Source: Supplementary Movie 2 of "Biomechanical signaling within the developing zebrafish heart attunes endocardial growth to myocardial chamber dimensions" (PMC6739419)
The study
The authors ask how growth of the endocardium (inner lining of the heart) is coordinated with that of the myocardium (heart muscle) in zebrafish embryos, using genetic conditions that alter heart chamber dimensions.

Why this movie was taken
It follows individual heart muscle cells in a living embryo overexpressing Wnt8a (hs:wnt8a, switched on by heat shock at 24 hours post fertilization, hpf); a companion movie shows wild type. The embryo is Tg(myl7:EGFP); Tg(hsp70l:wnt8a-GFP), with GFP shown in red. Injected myl7:TagRFP and myl7:TagBFP plasmids label heart muscle cells as a mosaic, so overlapping labels give mixed colours. The supplement says RFP is green and BFP blue; the printed label instead colours BFP green and RFP magenta, so this assignment is uncertain. The text links the movie to the atrium, but no chamber is labelled. Single panel; reconstructed confocal stacks (1 µm sections), one every 30 min, 48-52 hpf, heartbeat stopped with tricaine for imaging. No scale bar.

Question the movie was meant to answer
How do the size and shape of individual heart muscle cells behave over this period under Wnt8a overexpression?

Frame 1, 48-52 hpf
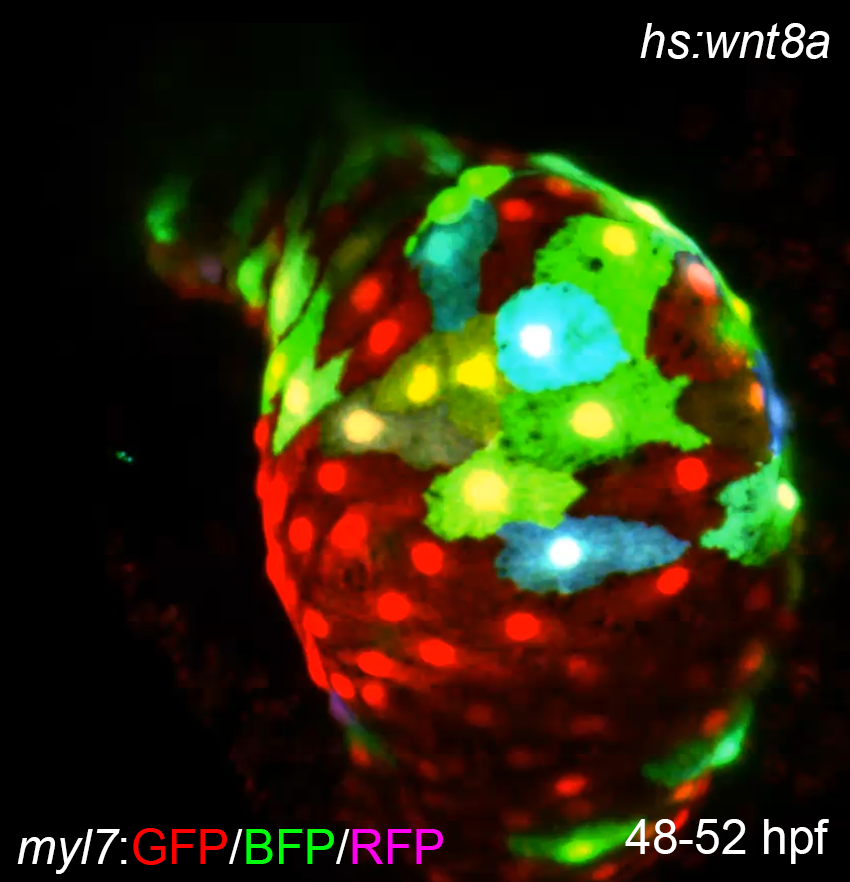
The heart muscle wall at two days is probably still a sheet about one cell thick, wrapped around the endocardium with extracellular matrix between them. Its cells are coupled at their junctions so they contract together, and a chamber can enlarge by adding cells or by existing cells spreading, thickening or changing shape. Wnt8a, a secreted ligand that can activate β-catenin signalling, was induced a day earlier, so the movie probes how individual muscle cells behave in a heart already exposed to it. Tricaine has stopped the beat, so contraction should not distort their outlines.

The myl7-driven GFP marks the muscle broadly and is strongest in nuclei, while the mosaic plasmids fill scattered cells and reveal their borders. The wall forms a large, rounded chamber, possibly the atrium, narrowing toward one end. On its exposed face, labelled cells are broad and irregular, some compact and others elongated, with jagged edges fitting against their neighbours. At the chamber's margin they appear as thin slivers, which suggests flat cells seen edge-on. Small unlabelled spots in several cells may be vacuoles or other structures that exclude the fluorescent protein. The muscle sheet looks continuous, but without wild type or a scale bar this frame cannot show whether Wnt8a has enlarged its cells.

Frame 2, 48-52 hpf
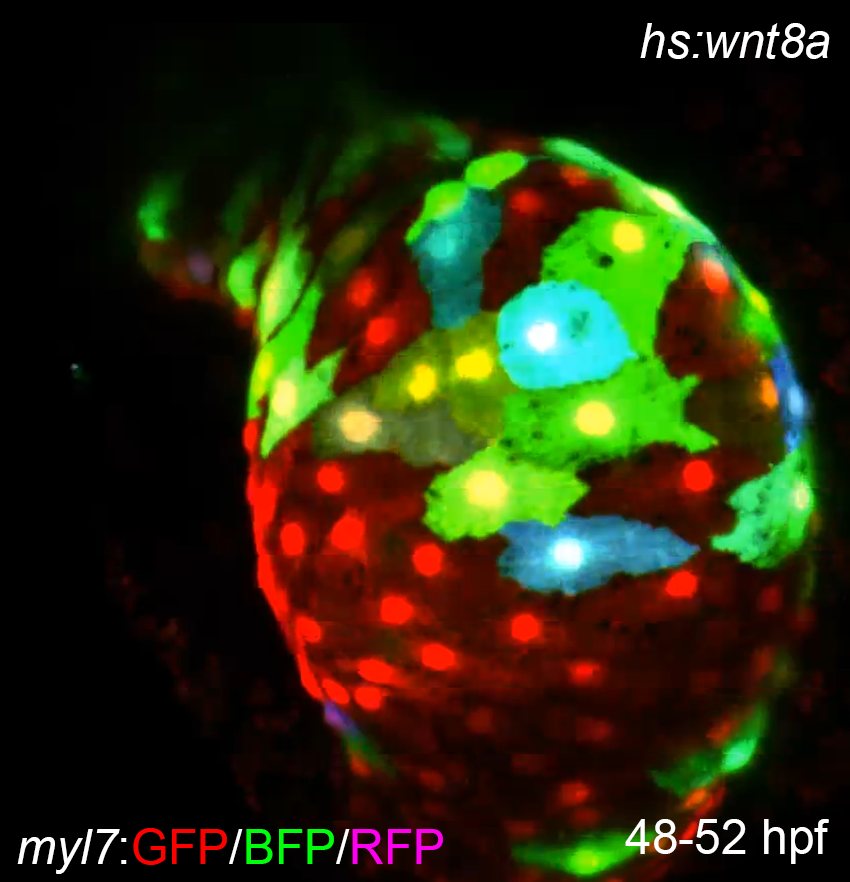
The chamber wall appears to expand slightly while its muscle sheet stays intact. Opposite margins move apart by about 5%, and nuclei across the exposed face spread by about 4% across the chamber and 2% along it. The labelled cells keep the same neighbours, with no division, gap or neighbour exchange visible among them, so this small change looks like existing cells being carried or stretched together. The compact, rounded cell and the lowest elongated cell each show about 4-7% more surface, and the broad cells keep their jagged, interlocking borders, as expected if junctions hold the sheet together.

Spreading growth of the cells could produce this, but so could a different degree of filling in the stopped heart or a slight tilt of the chamber. One interval cannot separate these, and nothing here ties the change to Wnt8a.

The mottled patch of weaker label beside the compact cell's nucleus, already faint at the start, becomes denser and more sharply bounded. It may be vacuoles or other structures excluding the fluorescent protein, or local thinning of the cell.

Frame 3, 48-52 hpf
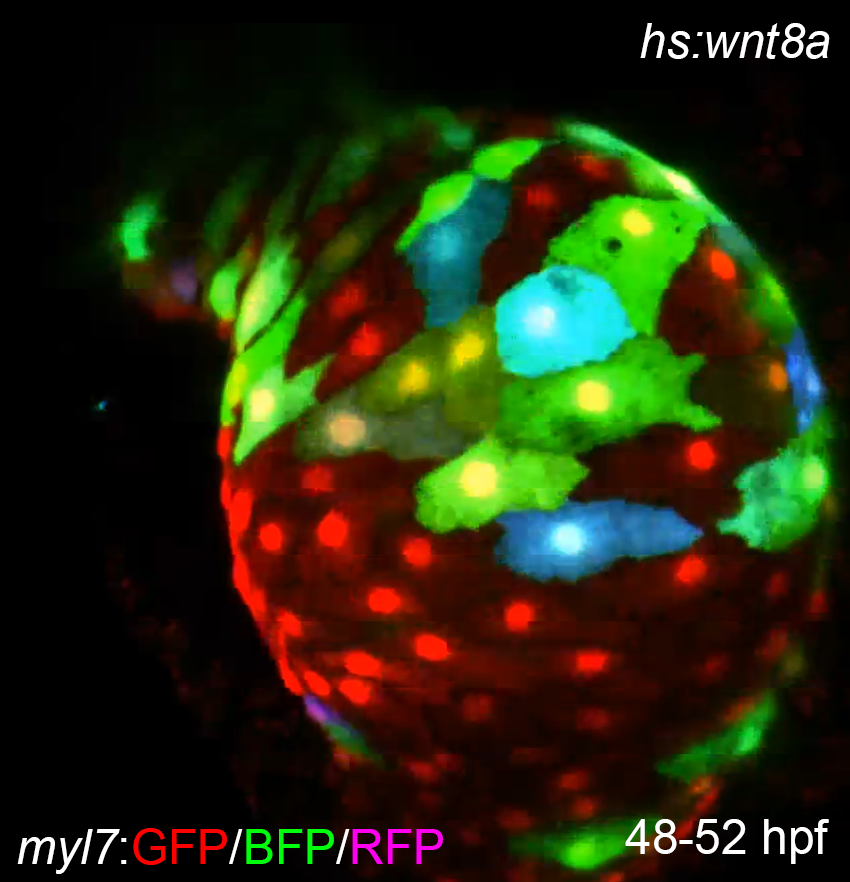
The chamber widens again, by roughly 7% from flank to flank, and this time the change is clearly directional: nuclei move apart across the chamber and draw together by a few percent at most along its length. Both flanks move outward, so tilt alone is an unlikely explanation. The labelled cells keep their neighbours and none divides, so the existing cells accommodate the widening.

They do not share it equally. The compact, rounded cell gains only about 2-3% in surface, while the two elongated cells below the centre each lengthen by about 5% and gain roughly a tenth in surface. Toward the flank beside the narrow end, the pale and spiky cells' nuclei separate by about 11%, and unlabelled nuclei there spread apart. These cells may be stretching or flattening, but some of the flank change could be curved wall turning to face the objective. Filling of the stopped heart remains an alternative to growth.

The compact cell's mottled patch no longer lies beside its nucleus; a similar patch, no smaller, now touches its upper edge, so the structure has probably moved within the cell. Fine dark spots in nearby cells become fewer, although the label is also dimmer and less crisp.

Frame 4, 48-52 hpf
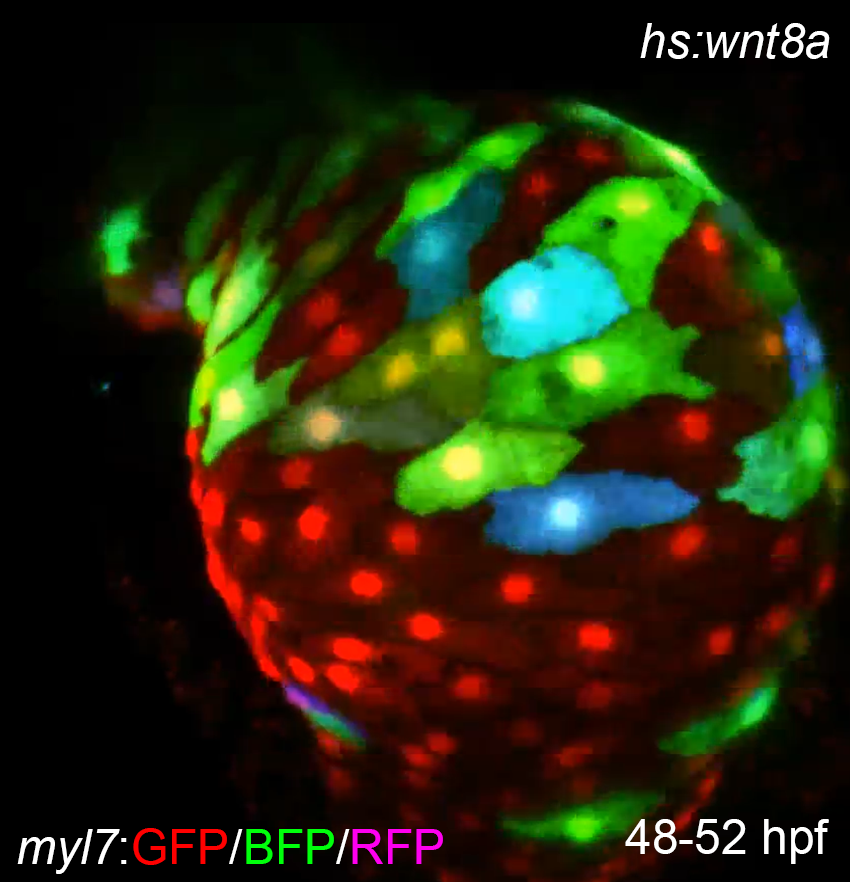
The chamber keeps widening, by about another 6-7% from flank to flank, while nuclear spacing along its length falls by about 2-3%. A third increase in the same direction suggests sustained enlargement rather than one-off jitter, although progressive filling of the stopped heart would look similar.

This time the middle of the sheet takes part: the two elongated cells below the centre lengthen by roughly 5-9%. The compact, rounded cell lengthens by 5-8%, narrows by about 5% and tilts toward the far flank, so its surface grows by only 3-4%. The spiky flank cell is mostly carried outward without lengthening, so strain is not fixed in the cells that stretched before. Neighbours stay together and no labelled cell divides, so existing cells probably cover the extra surface by flattening or growing. Surface views cannot separate these, because cell thickness is hidden.

The chamber also turns slightly, with nuclei on its far flank shifting while those near the narrow end hardly do, so some apparent shape change may be altered viewing angle. The compact cell's upper-edge patch shrinks to a small dark spot, and a second dim zone appears at its end toward the narrow part. The broad jagged cell develops a dim band beside its nucleus on the same side.

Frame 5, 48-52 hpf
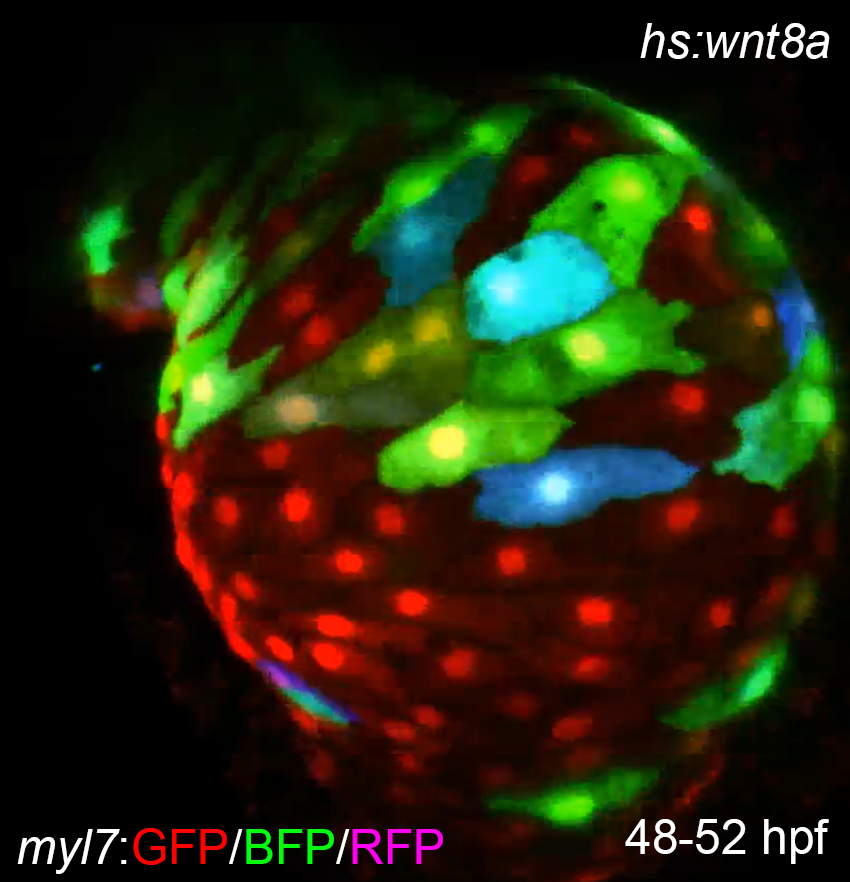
The chamber widens a fourth time, by about 5% from flank to flank, while nuclear spacing along its length falls by 2-3%. Repetition in one direction makes random jitter unlikely, but progressive filling of the stopped heart still fits as well as growth.

The stretch is uneven. Nuclei between the mid-face and the flank beside the narrow end separate by roughly 7-9%, whereas those toward the opposite flank change their spacing little. The lowest elongated cell lengthens by about 5% but narrows by the same amount, and the compact, rounded cell lengthens by 2-3% while narrowing, so neither gains visible surface. These cells are being drawn out across the chamber at this step rather than spreading. The spiky flank cell is again mainly carried outward.

Cells in the same sheet therefore respond differently, perhaps through differences in stiffness or junctional pull, although curved wall turning into view could exaggerate separation near the flank. No labelled cell visibly divides or changes neighbours, so existing cells probably still cover the added width.

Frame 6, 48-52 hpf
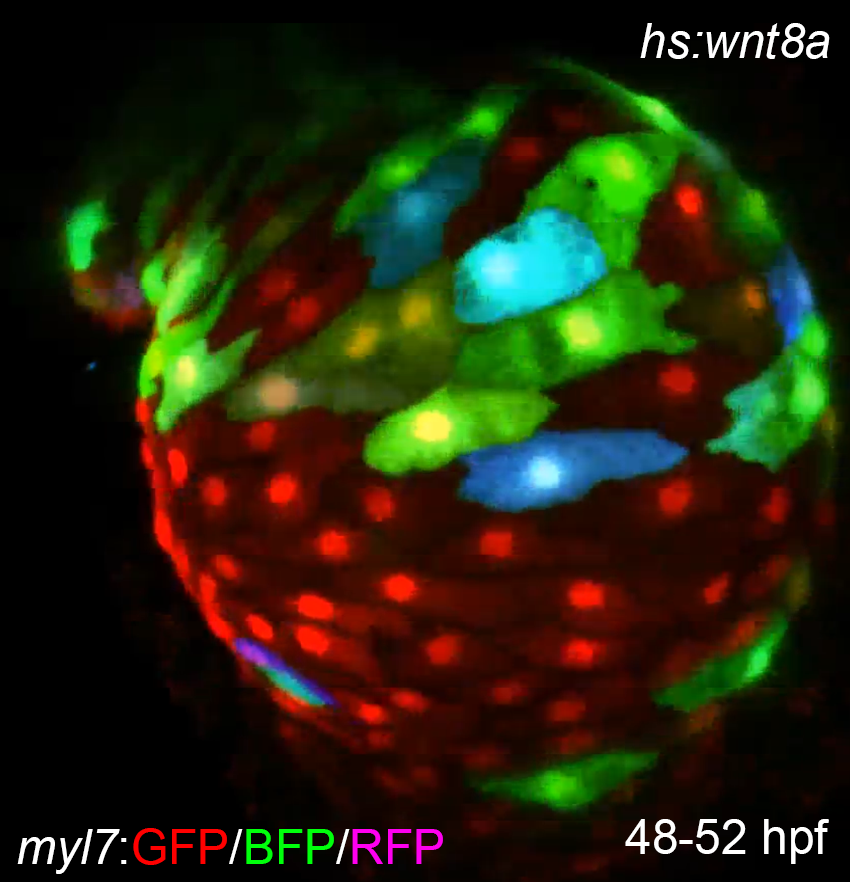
The chamber's enlargement slows to about 2-3% from flank to flank, after several larger steps, with nuclear spacing along its length essentially unchanged. The whole heart also drifts, carrying nearly all nuclei the same way, so the drift is probably movement of the embryo rather than tissue growth.

The remaining stretch falls in the middle of the exposed face. The nuclei of the spiky and pale cells near the narrow end move together without separating further, while the pale and broad jagged cells' nuclei separate by about 5%. The compact cell lengthens most clearly, by 4-5%, and gains 2-3% in surface, so it is no longer rounded. The lowest elongated cell lengthens by only 1-2% and its elongated neighbour hardly changes. Strain has therefore moved from the flank toward the mid-face, which argues against one persistently compliant cell. Slowing could mean tension is balancing, or that filling of the stopped heart is nearing its limit.

In the compact cell, the dark notch at its upper edge deepens and the dim zone at its end toward the narrow part enlarges. No labelled cell divides or changes neighbours.

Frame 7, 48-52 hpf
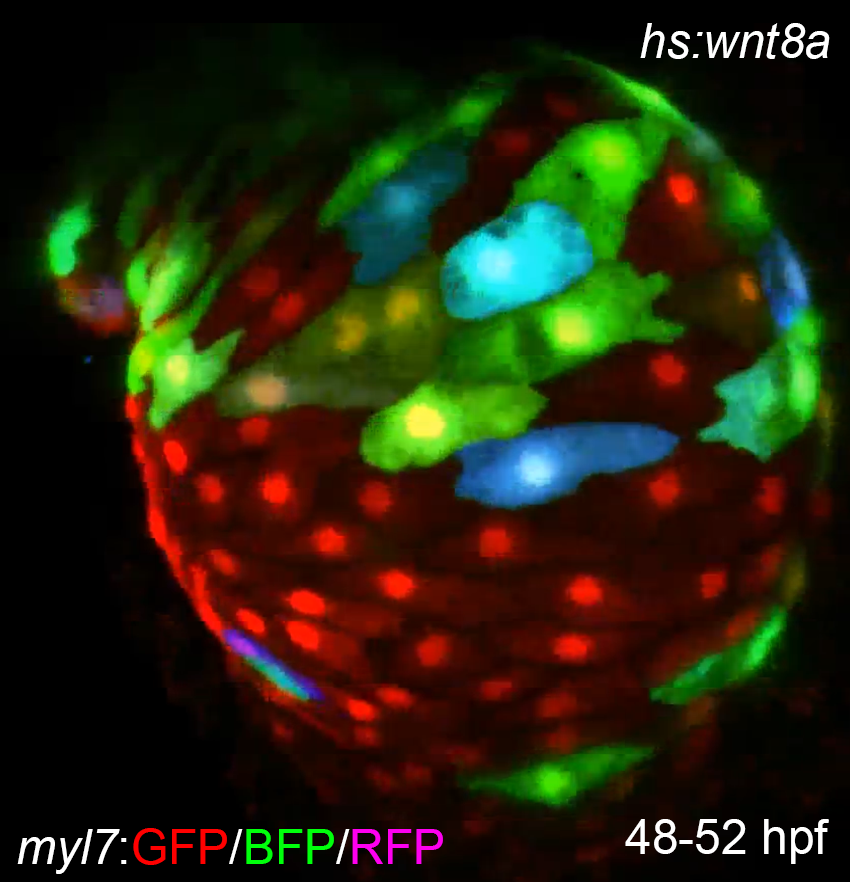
The chamber's widening has nearly stopped: the flanks separate by only about 1%, within measurement error. Most nuclei shift together toward the narrow end, so drift accounts for most of the movement. Nuclei at the top of the exposed face travel farther upward than those below, a spread of only 1-2% that slight rotation could explain.

The muscle cells also stop lengthening. The broad jagged and compact cells keep their length, and the two elongated cells below the centre are unchanged or a few percent shorter, with no labelled cell dividing or losing neighbours. Wall tension may have reached a balance, or the stopped heart may have finished filling; a pause in cell growth would look the same.

The compact cell keeps its outline to within about 2%, but the dim zone at its end toward the narrow part of the chamber enlarges and the notch at its upper edge persists. These weakly labelled areas are therefore lasting over several intervals rather than flickering. Its nucleus lags behind the drifting cell body and sits slightly more centrally, so its contents are probably rearranging within a stable border.

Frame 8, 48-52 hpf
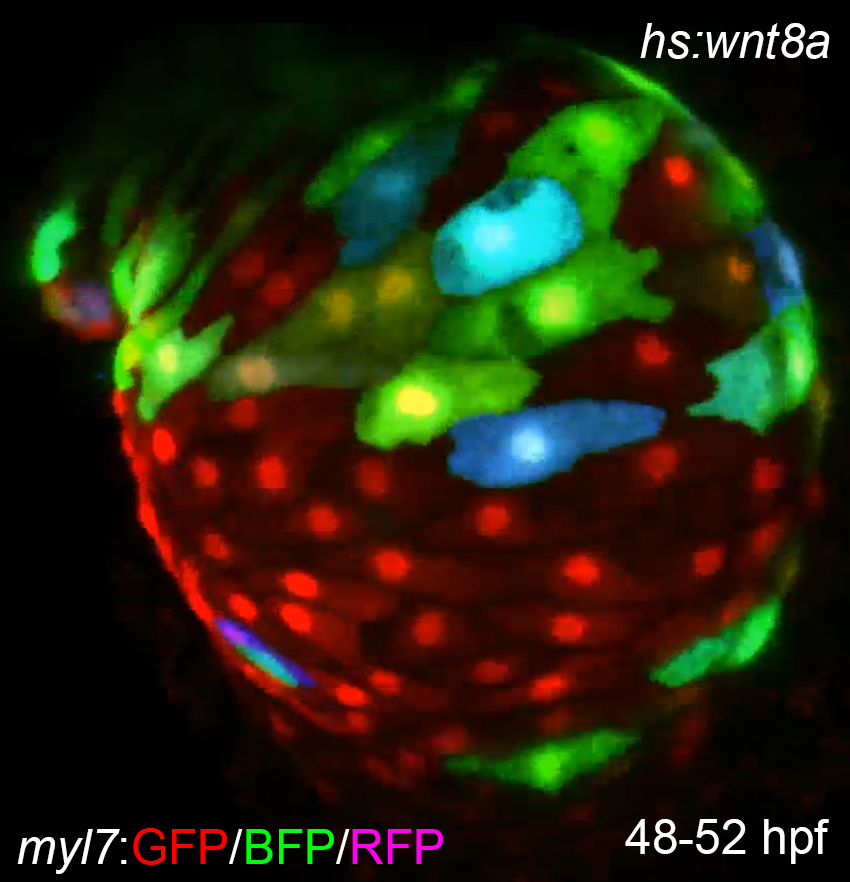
The chamber stays on its plateau: flank-to-flank width changes by only about 1%, and nuclei from the top to the bottom of the exposed face rise together, so most of the movement is again drift of the heart. This second near-static interval suggests the wall has reached a balance, whether because filling of the stopped heart has ended or because growth has paused.

The labelled muscle cells keep their size and neighbours, and none divides. The lowest elongated cell is 2-3% shorter but about 3% wider, with a blunter far tip and unchanged surface, so it is rounding slightly or being seen at a new angle rather than shrinking.

The compact cell changes more inside than at its border. Strong label withdraws further from its upper edge and from the end facing the narrow part of the chamber, leaving dim margins around a bright core over roughly a fifth of the cell. The nearly constant outline argues against the whole cell shrinking; cytoplasm may be gathering around the nucleus over thinner edges, or vacuoles may be excluding label.

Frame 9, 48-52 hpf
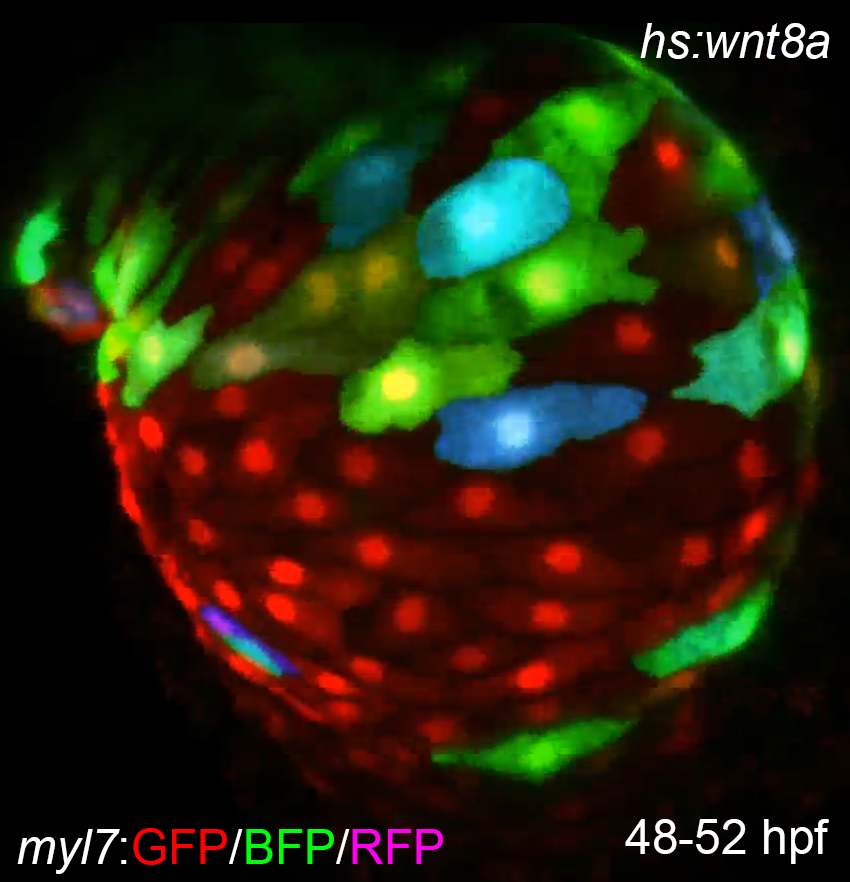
The chamber holds its size for a third interval, changing width by only about 1%, so the earlier enlargement still has not resumed. The heart drifts and probably turns slightly: mid-face nuclei travel farther than most nuclei near the far flank, two labelled cells on that side and the lower margin show about 5% more length, and the dim cell near the narrow end loses roughly a fifth of its visible surface. Turning of a curved wall explains these opposite changes better than cells growing and shrinking.

The labelled cells keep their neighbours, and none divides. The lowest elongated cell is about 2% shorter but slightly wider, so its visible surface is unchanged, again within what rotation could produce.

The compact cell refills its upper edge with label while its outline grows by only about 2%, but the end toward the narrow part of the chamber stays dim over much of its width. The two weak areas therefore behave differently: the edge notch was reversible, perhaps a vacuole or another structure that excluded label, whereas the dim end is lasting and may be thinner cytoplasm. The broad jagged cell keeps its shape, with its nucleus at about the same distance from both ends.

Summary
The heart muscle wall behaves as a continuous, junction-coupled sheet. Over 48-52 hpf it covers a widening chamber with the cells it already has. If each step in the notes is one 30-min stack, most widening falls between about 48 and 50 hpf, at about 4-7% per step, then slows to 2-3% and finally about 1%. From first to last frame the flanks separate by roughly 25-30%, while nuclear spacing along the chamber changes little or falls by a few percent.

The labelled cells followed here keep their neighbours, and I saw none divide. They lengthened mainly across the chamber. The chamber also drifted and turned, hiding cells near the narrow end and exposing more at the far and lower margins. Growth, flattening and passive stretch in a filling, tricaine-stopped heart could all contribute. In zebrafish generally, chamber ballooning is attributed to larger muscle cells plus cells added at the poles (PMC8375320). The movie cannot separate the mechanisms or show that Wnt8a is the cause.

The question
Yes for visible surface, only partly for true size. The compact cell's surface rises by about 20% over the movie. The lowest elongated cell gains about 25% by the sixth frame and keeps it. Both elongated mid-face cells lengthen by about 20% by the fifth or sixth frame and end about 15% longer; in the lowest one, late shortening is matched by widening, so its surface does not shrink. The broad jagged cell lengthens by perhaps 10-15%, mostly on the side toward the narrow end. The compact cell changes shape most: it lengthens by 20-30%, narrows by about 8% and turns from rounded to oval. Nuclei over the exposed face spread over about 20-25% more projected area, matching these cells without any visible division. Thickness is hidden and there is no scale bar, so volume is unknown. The wild-type heart in the companion movie also turns, and its atrial nuclei draw together in projection, so the two movies cannot be compared directly for growth.

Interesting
1. Widening is uneven. Nuclei of the spiky and pale cells separate by about 40% by the fifth frame, then fall back to about 24%, so turning of the curved flank contributes. Those of the pale and broad jagged cells separate by about 35% and stay apart. Wall near the narrow end may be softer or under greater tension. Confidence: moderate. Test with membrane-labelled 3D segmentation of thickness and volume, plus junctional laser cuts.

2. The compact cell has two kinds of weak label. A dark patch beside its nucleus is replaced by one at the upper edge, which shrinks, enlarges into a notch and has gone by the last frame; a dim zone at the end toward the narrow part appears in the fourth frame, grows and remains. The broad jagged cell develops a lasting dim band on the same side of its nucleus. Moving vacuoles could explain the patch and local thinning under stretch the dim zones, though tricaine or imaging stress could cause either. Confidence: moderate that the areas change, low on cause. Test with endolysosomal and membrane markers, faster imaging and briefly anaesthetised controls.

3. The angle between chamber and narrow end sharpens, while cells there converge as thin strips. The crease between the two chambers also deepens in the wild-type movie, so this is probably normal shaping of the atrioventricular junction, partly exaggerated by turning, rather than a Wnt8a effect. Confidence: low to moderate. Test with a canal marker, 3D reconstruction and actomyosin imaging with and without Wnt8a.

